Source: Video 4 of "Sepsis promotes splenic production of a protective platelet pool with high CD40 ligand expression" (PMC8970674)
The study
The authors induce sepsis in mice by injecting cecal slurry (CS) into the abdomen, and study where megakaryocytes (MKs, the cells that make platelets) mature and release platelets, and which signals control this.

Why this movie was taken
It tests the role of the cytokine IL-3. Two-photon intravital imaging of the exposed spleen, held under a suction window, in living anaesthetised Pf4-mTmG mice 5 days after CS. Mice received daily anti-HRP (control antibody) or anti-IL-3 neutralizing antibody. Green (GFP): MKs and platelets; red (tdTomato): other cells. The film opens with a title card for the control; the closing view is side by side, control left and anti-IL-3 right. The layout in between is not known from the material seen. White arrows are the authors' marks for platelet-producing MKs. Scale bar 50 µm; stacks 10 µm deep; Gaussian filtered. Each panel has its own printed clock; the frame interval is not stated.

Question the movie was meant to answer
Does neutralizing IL-3 affect the number of MKs in the spleen of septic mice, or their release of platelets?

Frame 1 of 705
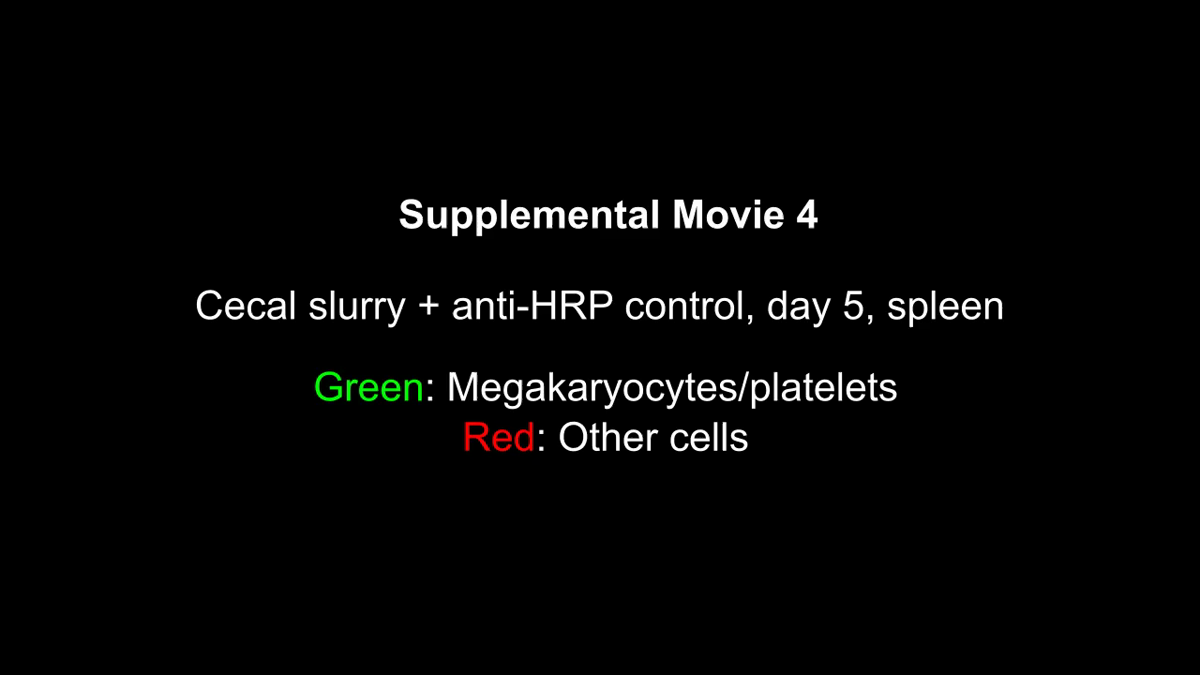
The system is the spleen of a septic mouse, an organ that in mice makes blood cells alongside the bone marrow and can expand that output under stress. Progenitors in the red pulp become megakaryocytes (MKs), which enlarge, replicate their DNA without dividing and build up a large internal membrane reserve. Work mostly in marrow shows that mature MKs push this membrane into nearby sinusoids as proplatelets, which blood flow helps break into platelets. In Pf4-mTmG mice, Cre expressed in the MK lineage switches cells from membrane tdTomato to membrane GFP, so GFP should outline MKs, their protrusions and the platelets they shed, while tdTomato marks most other cells.

The experiment asks what IL-3 contributes. In other work, IL-3 mainly supports early progenitors and MK precursors, so neutralizing it could reduce MK numbers. It could instead change how readily each mature MK releases platelets, and the two effects need separate readouts.

The opening card shows no tissue, so the spleen's state cannot yet be read. It announces the control, cecal slurry plus anti-HRP at day 5, in which IL-3 is not neutralized. This animal should therefore provide the septic baseline for MK number and platelet release.

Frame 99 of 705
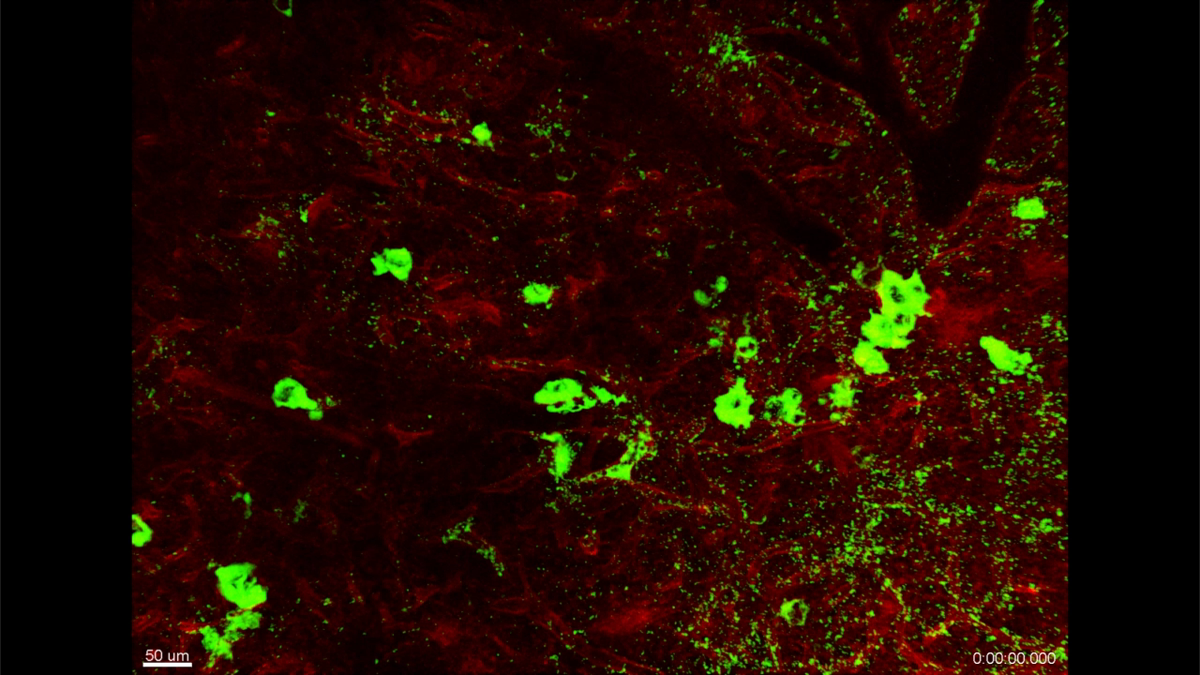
The septic control spleen holds many megakaryocytes with IL-3 signalling left intact. Roughly 15 to 20 large GFP-positive cells or cell groups lie in what is probably red pulp, many 25 to 45 µm across by the scale bar, a size that fits MKs well into maturation. Their membrane GFP surrounds dark interiors, probably nuclei that exclude the membrane reporter. Several MKs sit in contact in a cluster, which could reflect local expansion from shared progenitors or a favourable niche.

Some MKs have lobed, ragged edges or trail beaded GFP-positive material, as expected if they are extending membrane toward sinusoids. The clock reads zero, though, so shape alone cannot separate platelet release from a resting irregular outline or a dying cell. The abundant fine GFP specks are mostly platelet-sized and unevenly distributed. They need not have been made here, because the spleen also pools circulating platelets. Release must be judged by following individual MKs as they shed membrane.

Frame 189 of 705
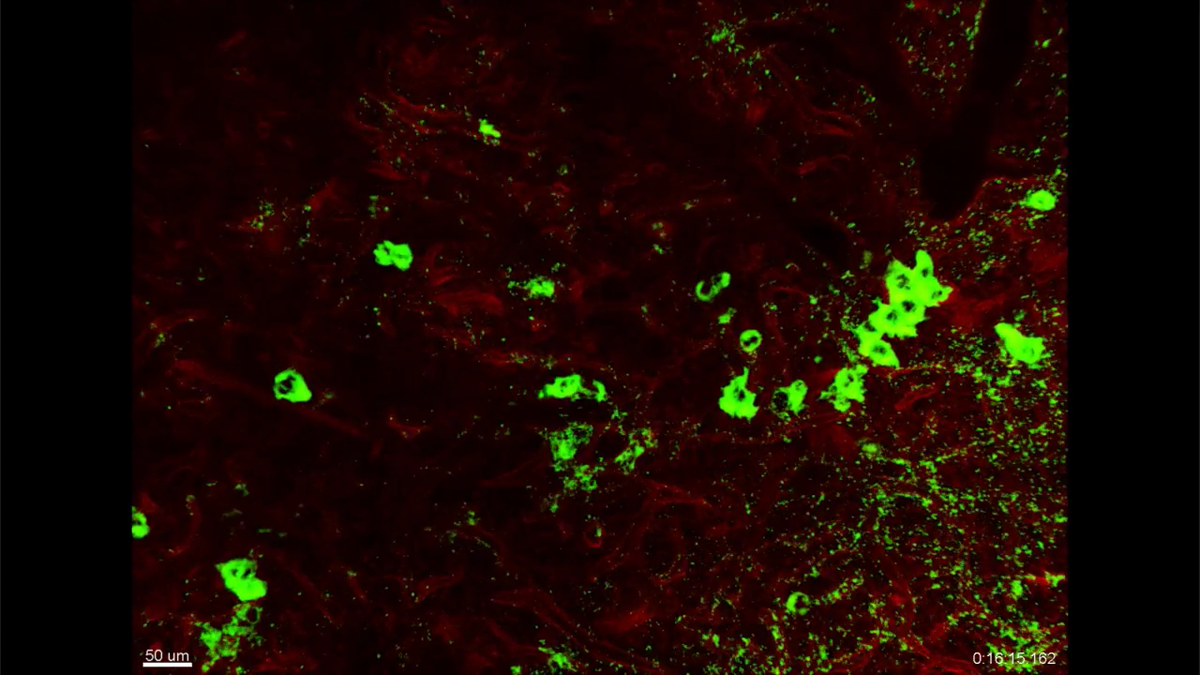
The septic spleen sheds megakaryocyte membrane at several places, most clearly from three neighbouring MKs near the centre of the field. The uppermost begins solid, edged by looped GFP-positive processes. It puts out a thin straight process at about 3 minutes, loses it by 6, and keeps only about two-thirds of its imaged area at 16 minutes. One MK below it loosens from a compact body into a wider mesh with fragments beyond, and its neighbour, lacy from the start, loses about half its area. Conversion of membrane reserve into proplatelets and platelet-sized pieces would look like this. MK death, or cell bodies slipping out of the thin stack, could look similar, and depth does shift somewhat.

Most other MKs, including the cluster, stay in place and keep their bulk, so release is asynchronous even with IL-3 available. The cluster may still shed locally: a small tethered piece at its upper edge fades, and beads begin to gather along its flank facing the field centre. One isolated MK grows a short beaded tail, while another loses the bead beside it. Platelet-sized specks rearrange throughout, so they cannot be assigned to particular MKs.

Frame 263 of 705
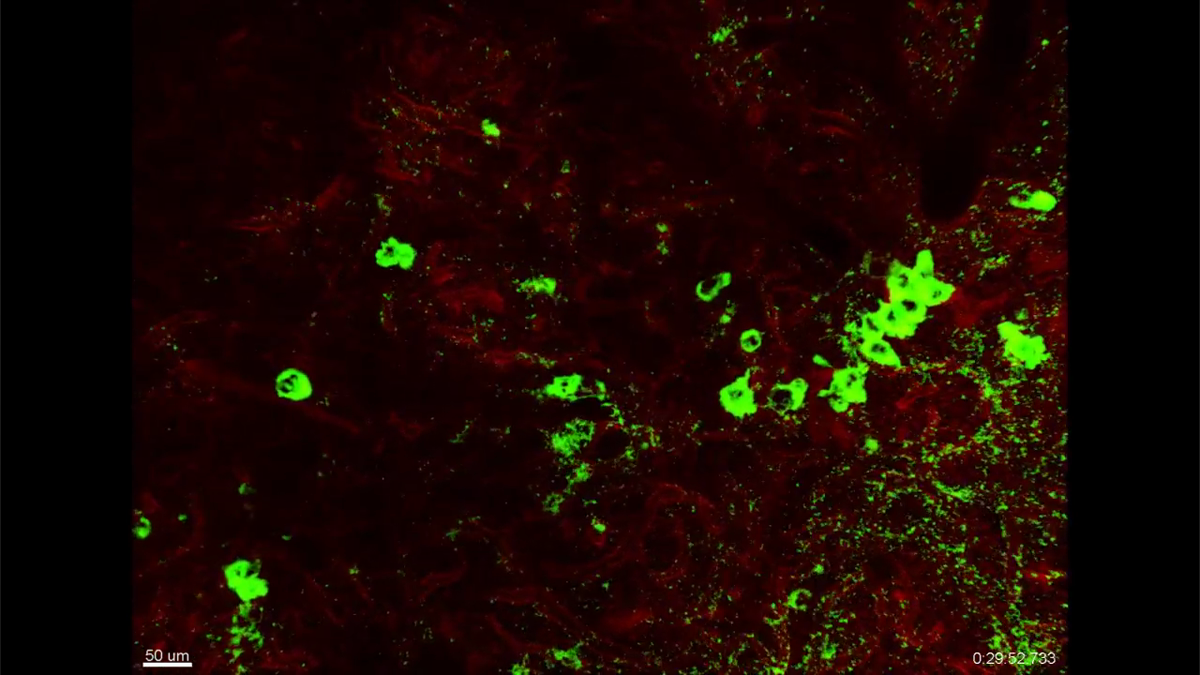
The septic spleen's megakaryocytes (MKs) keep releasing membrane unevenly, a few at a time, with IL-3 signalling intact. Over roughly 14 minutes, the lacy central MK nearer the cluster thins to scattered specks, losing more than half of its remaining area. The mesh beside it largely persists, while a beaded chain of pieces builds up below, and beads also string out between the upper MK and the thinning one. A lacy GFP-positive mass beside the MK at the lower left roughly halves, although that MK stays bulky. Losses and gains at neighbouring sites make a whole-field focus shift less likely, and fit membrane breaking into proplatelet and platelet-sized pieces. Local depth changes or MK death remain possible.

The cluster keeps its main bodies, but beads and fragments thicken along its flank facing the field centre, which could be local shedding. A round GFP-positive bead beside the MK just below the cluster, already present earlier, gains a tail from about 21 minutes that reaches the MK by about 27. It may be a protrusion, or a stalk drifting into the imaged slab. Most isolated MKs hold their shape, so many can persist without visible release on this timescale.

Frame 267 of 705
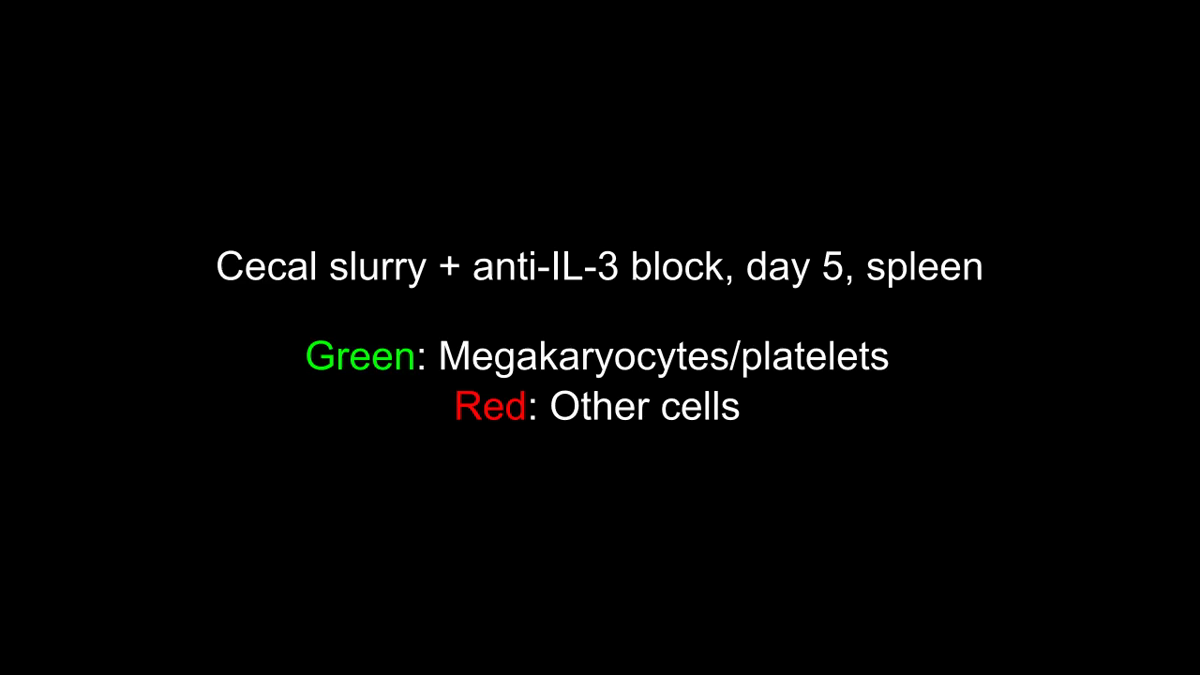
The septic system now loses its IL-3 signal: the movie leaves the control at about 30 minutes and announces a spleen treated with anti-IL-3. No tissue is visible yet, so its response cannot be read. The control's megakaryocytes (MKs) did not visibly change before the cut, leaving a baseline of roughly 15 to 20 MKs or MK groups, with about three sites of probable release.

In other work, IL-3 rises in sepsis and acts through its receptor and JAK2-STAT5 to support survival and division of early progenitors, while thrombopoietin drives much of MK maturation. MKs take days to develop, so daily neutralization could thin the precursor pool and leave fewer MKs, with the survivors still able to fragment. If IL-3 instead promotes release, MKs should be similarly numerous but stay intact. Because the control MKs were clustered unevenly, a count from one field of a different mouse will be only suggestive.

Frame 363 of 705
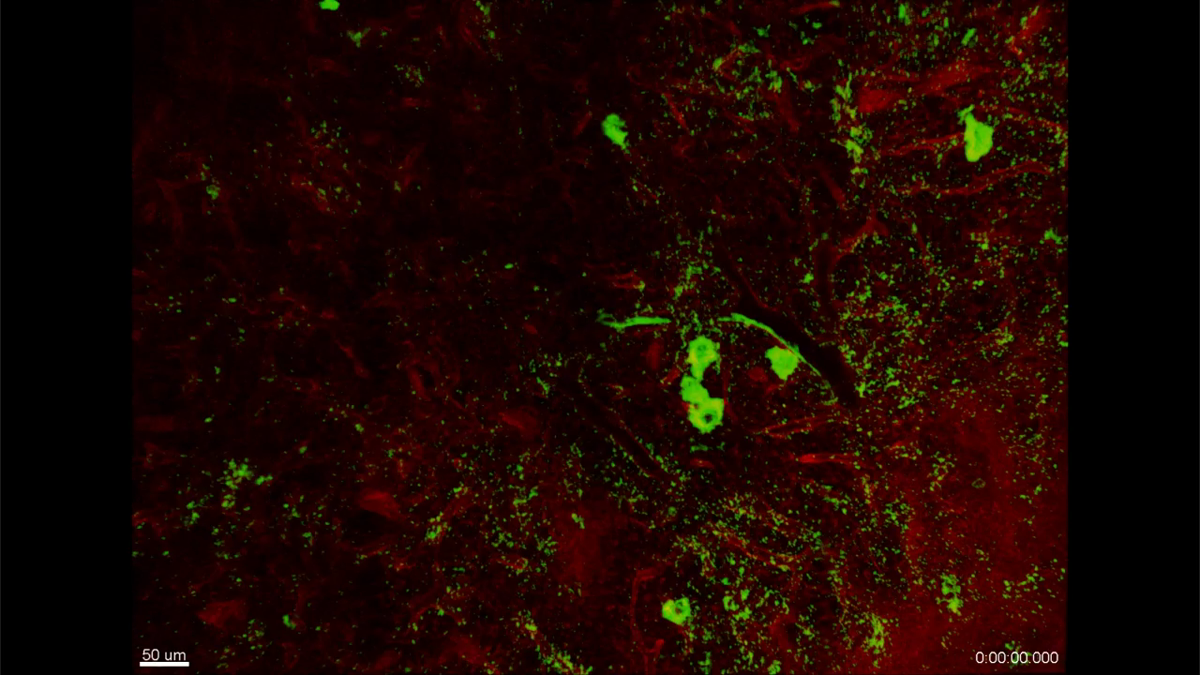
With IL-3 neutralized, the septic spleen holds far fewer megakaryocytes: about eight large GFP-positive cells, three of them in a short chain, with roughly a third of the control field's GFP-positive MK area. This fits a thinner precursor pool, though it is one field in another mouse, and a sparser region or depth could look the same. The remaining MKs are still about 25 to 50 µm across, some with dark centres that are probably nuclei, so a reduced supply seems more likely than a block to enlargement.

One MK touches a thin GFP-positive strand running over 100 µm along a dark, vessel-like channel. A second segment, about 75 µm long, lies in line with it across a gap dotted with specks, just beyond the upper MK of the chain. Together they could be one long proplatelet broken or dipping out of the slab, but also flattened labelled cells or platelets lining the wall; beading or movement would help decide. Platelet-sized specks remain abundant, probably because the spleen pools platelets made elsewhere, so they are a poor gauge of local production. The clock reads zero, so release cannot yet be judged.

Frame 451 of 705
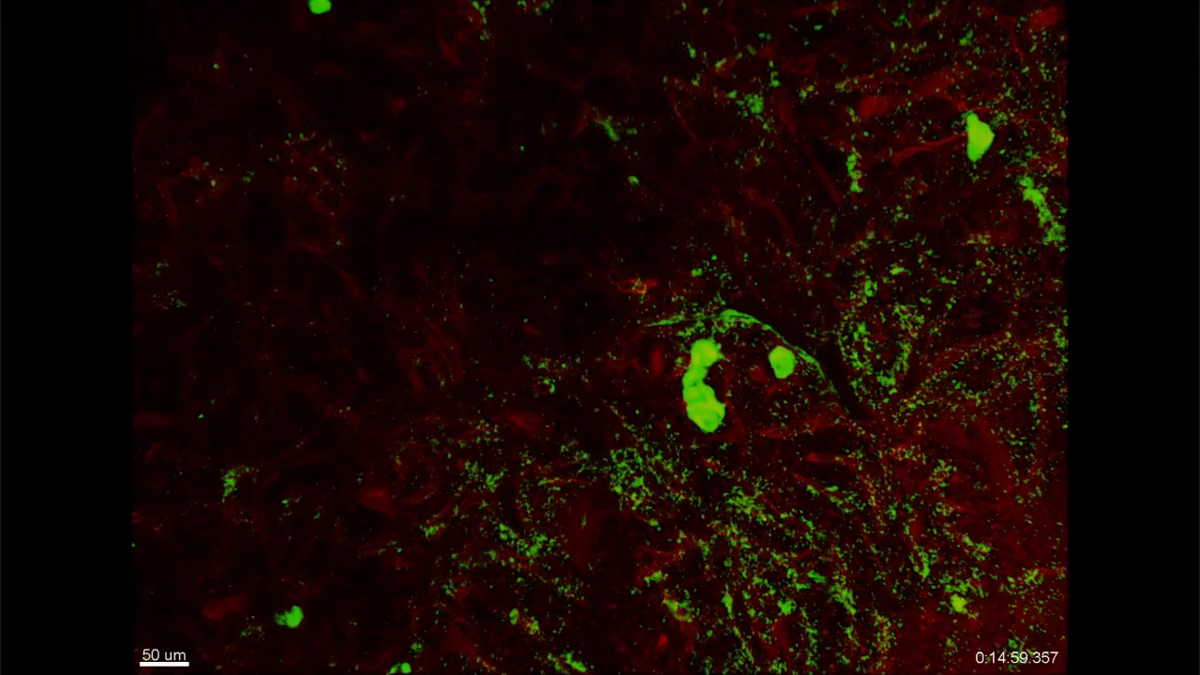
With IL-3 neutralized, most of the septic spleen's remaining megakaryocytes (MKs) hold their membrane over 15 minutes, but probable proplatelet material beside them is on the move. The strand's far segment draws in toward the chain by about 50 µm, roughly 3 µm per minute, while short pieces fill the gap above the chain's upper MK until the two segments nearly join at about 8 minutes. The segment along the channel then thins to a beaded line, breaks at 12 to 14 minutes and is nearly continuous again by 15. Shifting and beading fit proplatelet material moving along a vessel wall better than a fixed flattened cell, though platelets on the wall or small depth shifts could mimic it.

The chain of three and the large MK toward the upper right stay whole. The MK beside the strand loses over a quarter of its imaged area, so it may be feeding the strand or sinking from the slab. Two isolated MKs dwindle, the upper to a ragged remnant, while a compact GFP-positive cell emerges at the lower left, so depth drift explains much of this. A beaded GFP-positive column builds up near the right edge with no visible parent MK. Low MK number remains the firmer contrast with control; any change in release per MK is unresolved.

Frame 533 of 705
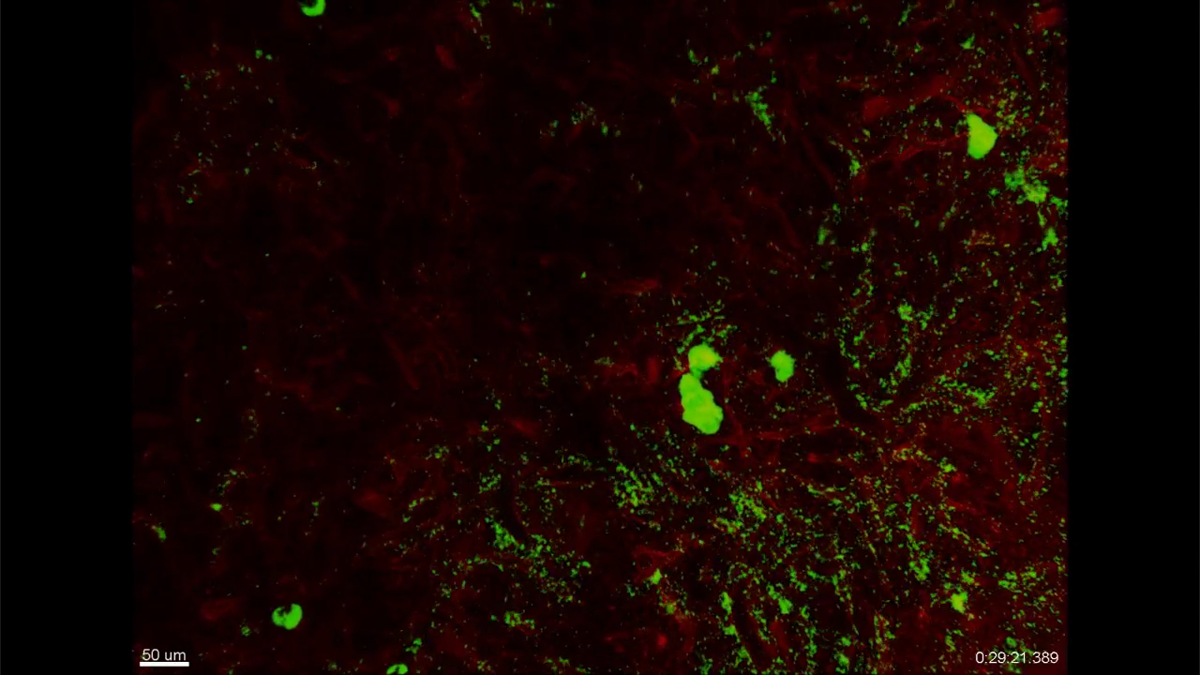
The septic spleen's few remaining megakaryocytes (MKs) stay largely whole under anti-IL-3 for another 14 minutes, so low MK number is still the clearest contrast with control. The chain and the large upper-right MK keep their places and bulk, and their neighbour beside the channel shrinks slightly. The ragged upper MK is reduced to a few separate beads, which could be its last pieces. The MKs at the lower left and upper edge now show dark, probably nuclear, centres, so the imaged slab is still drifting in depth.

The strand breaks again beside the neighbouring MK at about 16 minutes. A minute later its far piece lies further along the channel wall, and by about 17.5 minutes it is gone, while the dark channel stays visible. A tangle of short pieces above the chain then thins to specks. This strengthens the proplatelet reading, as if the strand broke and flow carried it off, though a thin structure could also leave the slab. No parent MK visibly shrinks to match.

The beaded column near the right edge first thickens, then loosens into patches after about 22 minutes, perhaps fragmenting proplatelet material or a dispersing platelet aggregate. Some release may therefore persist without IL-3.

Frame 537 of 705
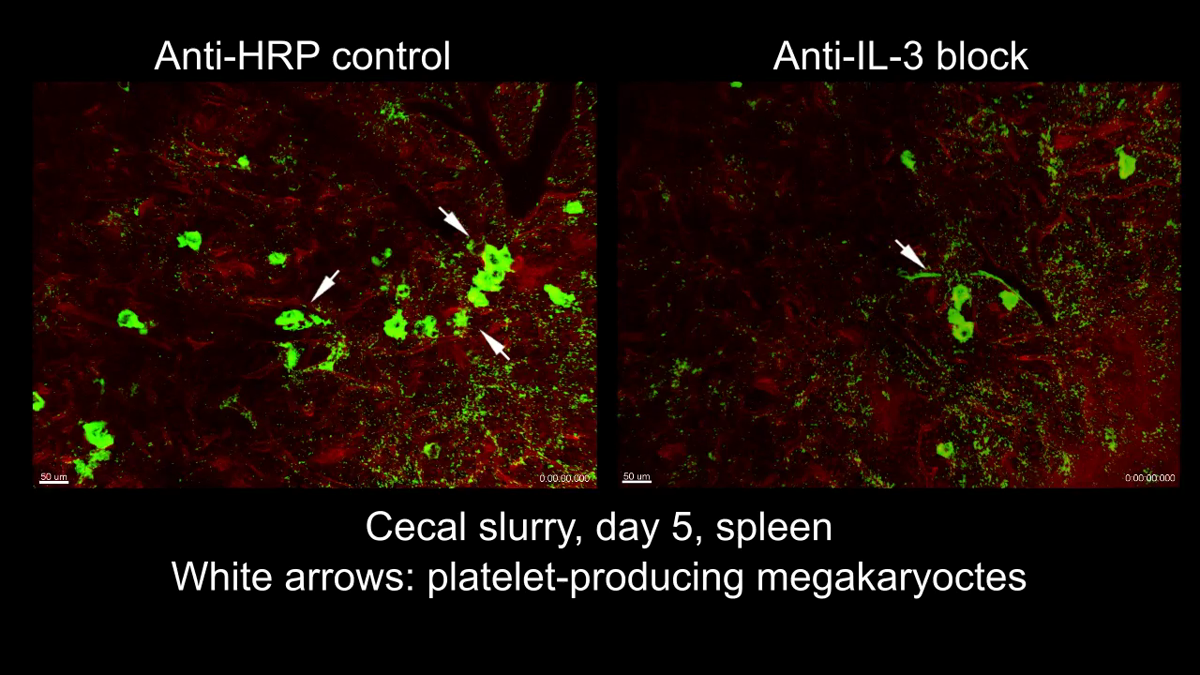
The two septic spleens return to time zero side by side, so no new biology has elapsed, but the pairing sharpens the contrast. With IL-3 available, megakaryocytes (MKs) are roughly two to three times as numerous, and the authors' arrows mark three platelet-producing sites against one under anti-IL-3. Set against about 20 and 8 cells, the marked fractions are similar. Fewer MKs could therefore explain less total release without a weaker release step in each cell, though these counts are too small to exclude one.

The control arrows pick out the solid uppermost MK of the central trio, edged with looped processes, rather than the two looser MKs below it; the MK below the cluster; and a small piece tethered to the cluster's upper edge, where release may be a local protrusion that leaves the cell bodies whole. The anti-IL-3 arrow points to the strand's far segment near the chain, so the authors favour the proplatelet reading, with the chain a possible parent. The replay should test this.

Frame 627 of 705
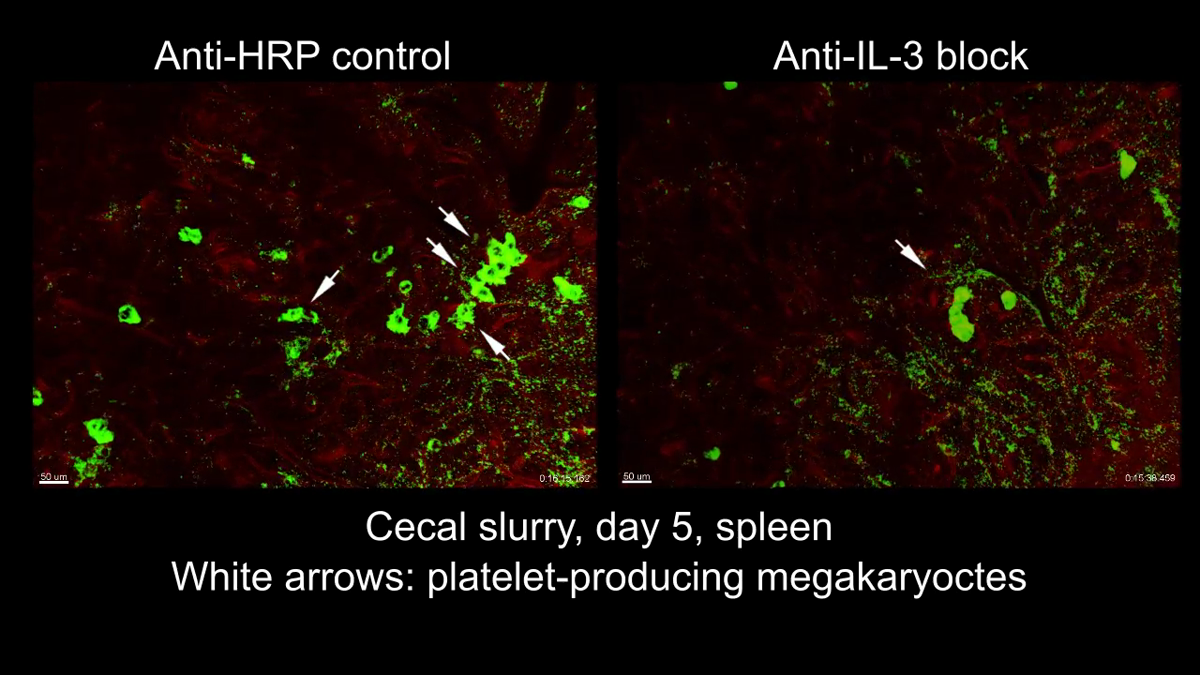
The control spleen's megakaryocytes (MKs) release membrane piecemeal over 16 minutes. The arrowed central MK shrinks by about a third and keeps a separate fragment beside it, while the unmarked pair below it loosens into meshes of pieces, so the arrows may not count every releasing cell. At about 5 minutes the authors add a fourth arrow at the cluster's flank facing the field centre, and beads and fragments gather there over the next 10 minutes. The tethered piece at the cluster's upper edge fades meanwhile. The cluster keeps its bulk, consistent with local shedding.

With IL-3 neutralized, the arrowed strand is mobile. Its far end draws in by about 50 µm, its two segments nearly join above the chain by about 8 minutes, and the part along the channel then thins to a beaded line, breaks, and fills in again by about 15 minutes, while the chain stays whole. This favours a proplatelet breaking up or being carried along, although depth drift and platelets lining the wall remain possible.

Release therefore probably continues without IL-3. Four marked sites against one roughly track MK number, and are too few to compare release per cell.

